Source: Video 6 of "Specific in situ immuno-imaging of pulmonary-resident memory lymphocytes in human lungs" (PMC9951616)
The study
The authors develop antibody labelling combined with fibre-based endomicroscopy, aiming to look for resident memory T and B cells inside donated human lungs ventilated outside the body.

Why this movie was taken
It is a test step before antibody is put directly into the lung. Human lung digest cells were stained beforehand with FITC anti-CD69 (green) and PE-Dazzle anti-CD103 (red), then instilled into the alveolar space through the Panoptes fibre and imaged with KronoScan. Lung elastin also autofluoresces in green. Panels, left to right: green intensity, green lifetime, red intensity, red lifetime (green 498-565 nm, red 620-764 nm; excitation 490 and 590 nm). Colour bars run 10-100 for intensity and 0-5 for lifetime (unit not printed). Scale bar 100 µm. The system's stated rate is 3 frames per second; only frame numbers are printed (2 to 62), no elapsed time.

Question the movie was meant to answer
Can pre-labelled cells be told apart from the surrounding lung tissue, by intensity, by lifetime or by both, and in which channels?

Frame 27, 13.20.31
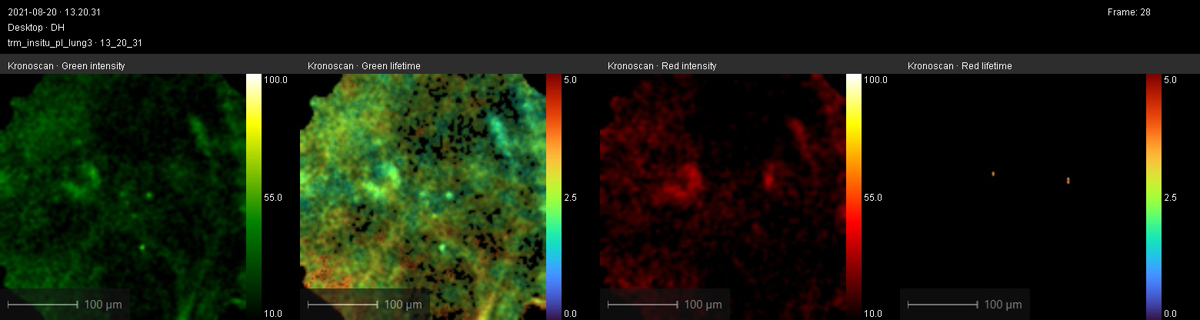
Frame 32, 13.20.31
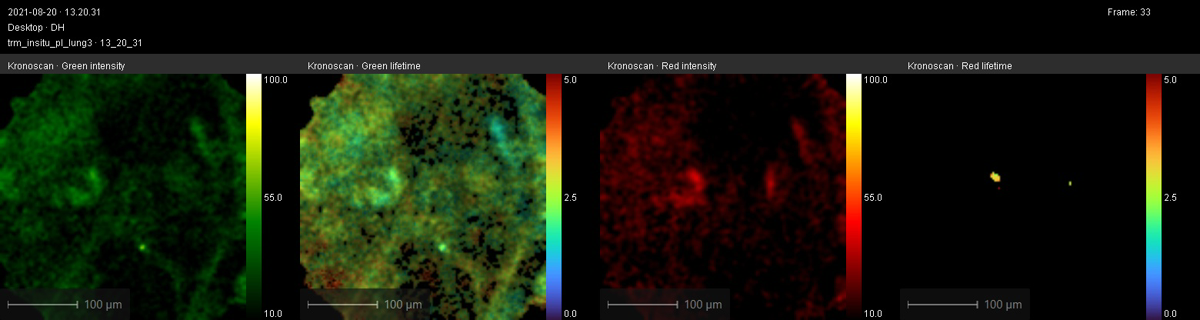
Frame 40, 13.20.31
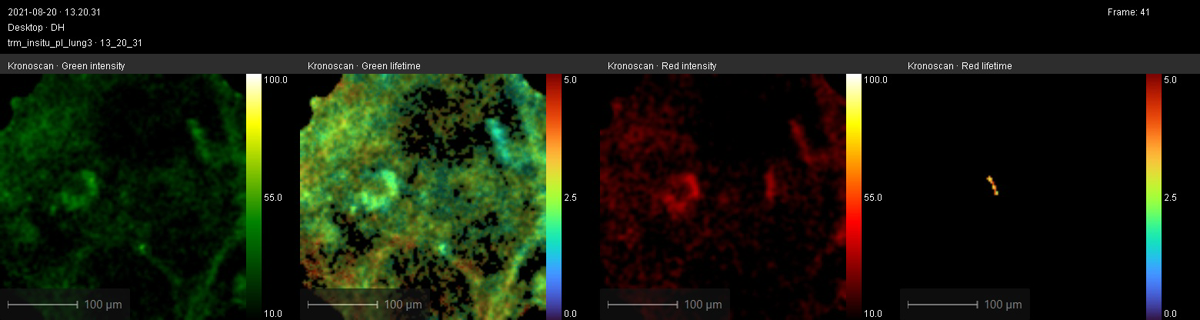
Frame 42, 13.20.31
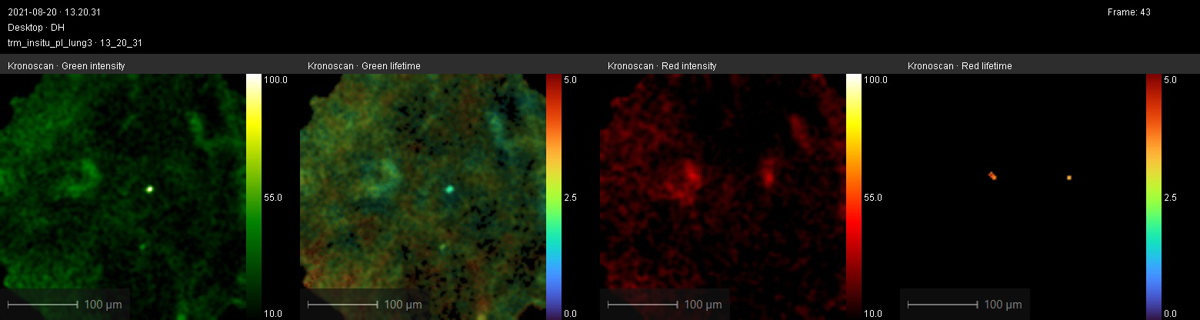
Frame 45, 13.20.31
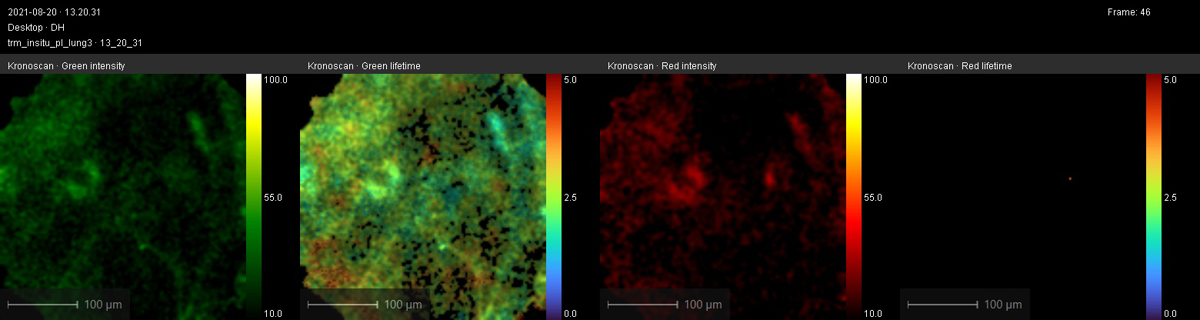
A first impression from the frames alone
The loose body returns to the same one or two places relative to the fibre, not to the wall. Comparing the close-ups, the body's position relative to the fibre field is nearly identical in frames 28-30 and 46-55. It is also nearly identical at a second place about 6-7 µm away in frames 42-43 and 56-59. Each place recurs within roughly a micrometre by my reading, across absences of many frames. Over the same visits the ring sits at different distances from the body, so the place is not fixed in the tissue. A cell drifting freely in alveolar fluid, or one attached to the wall, should not return so precisely. Inference: the body probably never left. It may be tethered or loosely lodged at the fibre tip, for example by mucus or surfactant film, and be pushed in and out of the collected depth between two rest positions. A duller alternative is that multicore fibres sample space through discrete cores, so a bright point snaps to the nearest core group. This revises the notes, which favour a cell carried in by the wall and its fluid.

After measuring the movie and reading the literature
Labelled cell briefly held still against fibre
In one of its five visits, a bright labelled cell in a ventilated human lung stayed still in the fibre's view while lung tissue around it slid by 2-4 µm or more, but its repeated returns to similar places mostly follow the breathing cycle and do not show that it is tied to the fibre.

The tests that would settle this, washing or retracting the fibre and measuring depth, cannot be run on a movie. What follows concerns one loose body in one recording.

A labelled body in a ventilated lung disappears and reappears at similar places in the view. The positions are largely as the first reader said. In frames 46-55 it stays within 0.3 µm while the nearby autofluorescent ring slides 6-8 µm. In the quieter core of that run all six usable tissue tracks still moved at least 2 µm. At frames 43-44 and 56-59 it sits about 7 µm away, agreeing to within a micrometre. Frames 28-30 match the first place less well, by 0.6-2.4 µm.

Does it belong to the fibre? Of five visits, one is clearly fixed in fibre coordinates (46-55), one in x only (56-59) and one weakly (42-44). In frames 27-30 it follows the ring better than the fibre, and in 14-16 it follows neither in y. So fibre holding is seen at times, not generally.

The return to two places does not need a tether. The tissue cycles about every 14 frames. The body is present at four of four excursion peaks, and outside the peaks in 11 of 36 frames, ten in one run. The second place occurs only at two successive peaks, when the tissue had also come back to within about 0.7 px. Earlier the body, if the same one, travelled some 56 µm. Core sampling is an unlikely cause: in a simulation an 8 µm source was misplaced by at most 1.2 µm.

My reading, about even odds, is a cell pressed at times against the glass and held, then dragged or lost as the breath turns. Contact, depth and identity are inferred. A wall-carried cell (0.2), a tethered one (0.15) or several cells (0.1) remain open. The neighbouring bright body is a firmer case: SD about half a micrometre in fibre coordinates over frames 3-61.

None of five other movies showed the return, but only one was measured over a long track. There, in Video 8, a body moved with a septum in x (r 0.98, slope 0.69).

Figure 5C shows this pair as detected cells; neither the paper's text nor its supplements, as far as read, discuss motion. Breathing motion in such imaging is known. What is left is a single instance and a modest caution: a cell seen through a contact fibre may not sit on the tissue behind it.

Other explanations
1. Tethered or film-bound at the fibre tip with rest positions (first reader): 0.15. For: immobility in 46-55; a neighbour body that is fibre-fixed throughout. Against: 56 µm travel, breath-linked site 2, tissue-following in 27-30, 0.6-2.4 µm mismatch in 28-30.
2. Carried by a patch of wall, perhaps pinned at times by the fibre: 0.2. For: tissue-following in 27-30; site 2 recurs when tissue recurs. Against: 46-55, where 6 of 6 usable tissue tracks moved and the body did not; the breath 2 to 3 shift.
3. Different cells at similar places: 0.1. 5 million cells were instilled and brightness differs between visits. Not excludable.
4. Snapping to fibre cores as the full account: 0.03. Pitch about 3.5 µm (my arithmetic); simulated centroid error SD 0.5 µm, at most 1.2 µm for an 8 µm source, against a 6.8 µm step; body creeps by small steps in frames 4-12. The simulation assumes an irregular square lattice, not the real one. Sub-micron agreement should not be over-read.
5. Repeated frames: excluded; smallest frame-to-frame difference 2.27 grey levels.

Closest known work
Nearest opened: PMC12251131 (matched passages), a motion-compensation pipeline for pulmonary lifetime endomicroscopy. Same: breathing shifts tissue relative to the fibre; small dynamic objects can be lost in fusion. Differs: no passage read describes a cell that holds in fibre coordinates while tissue slides. What is left as new is only that single instance.
PMC6363193 (matched passages): related instrument; resolution limited by core spacing and coupling. No cell motion in the passages read.
PMC9951616 (source, opened): same movie, motion not described.
PMC9759058 (search abstract only): respiratory motion in rodent lung intravital microscopy; different method.

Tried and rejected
Blob finder failed at an image edge, replaced by Gaussian fits capped at saturation. The middle-strand track contains the neighbour body in its template and was discarded; lower-left and lower-right tracks hit the search limit at breath peaks and were used only for 47-54. Upper-left and hook tracks were kept. Bleaching as a clue to whether the loose body stayed lit is inconclusive: capped fits give 204 (frame 1) against 238 (46), but the lifetime-panel scaling gives about 513 against 241. Persistent-spot search mostly found scale-bar lettering. Video 8: body follows a septum in x with r 0.98 but slope 0.69, and the septum's y track hits the search limit, so its y figure (r 0.80) is unreliable; the lattice histogram there was uninformative.

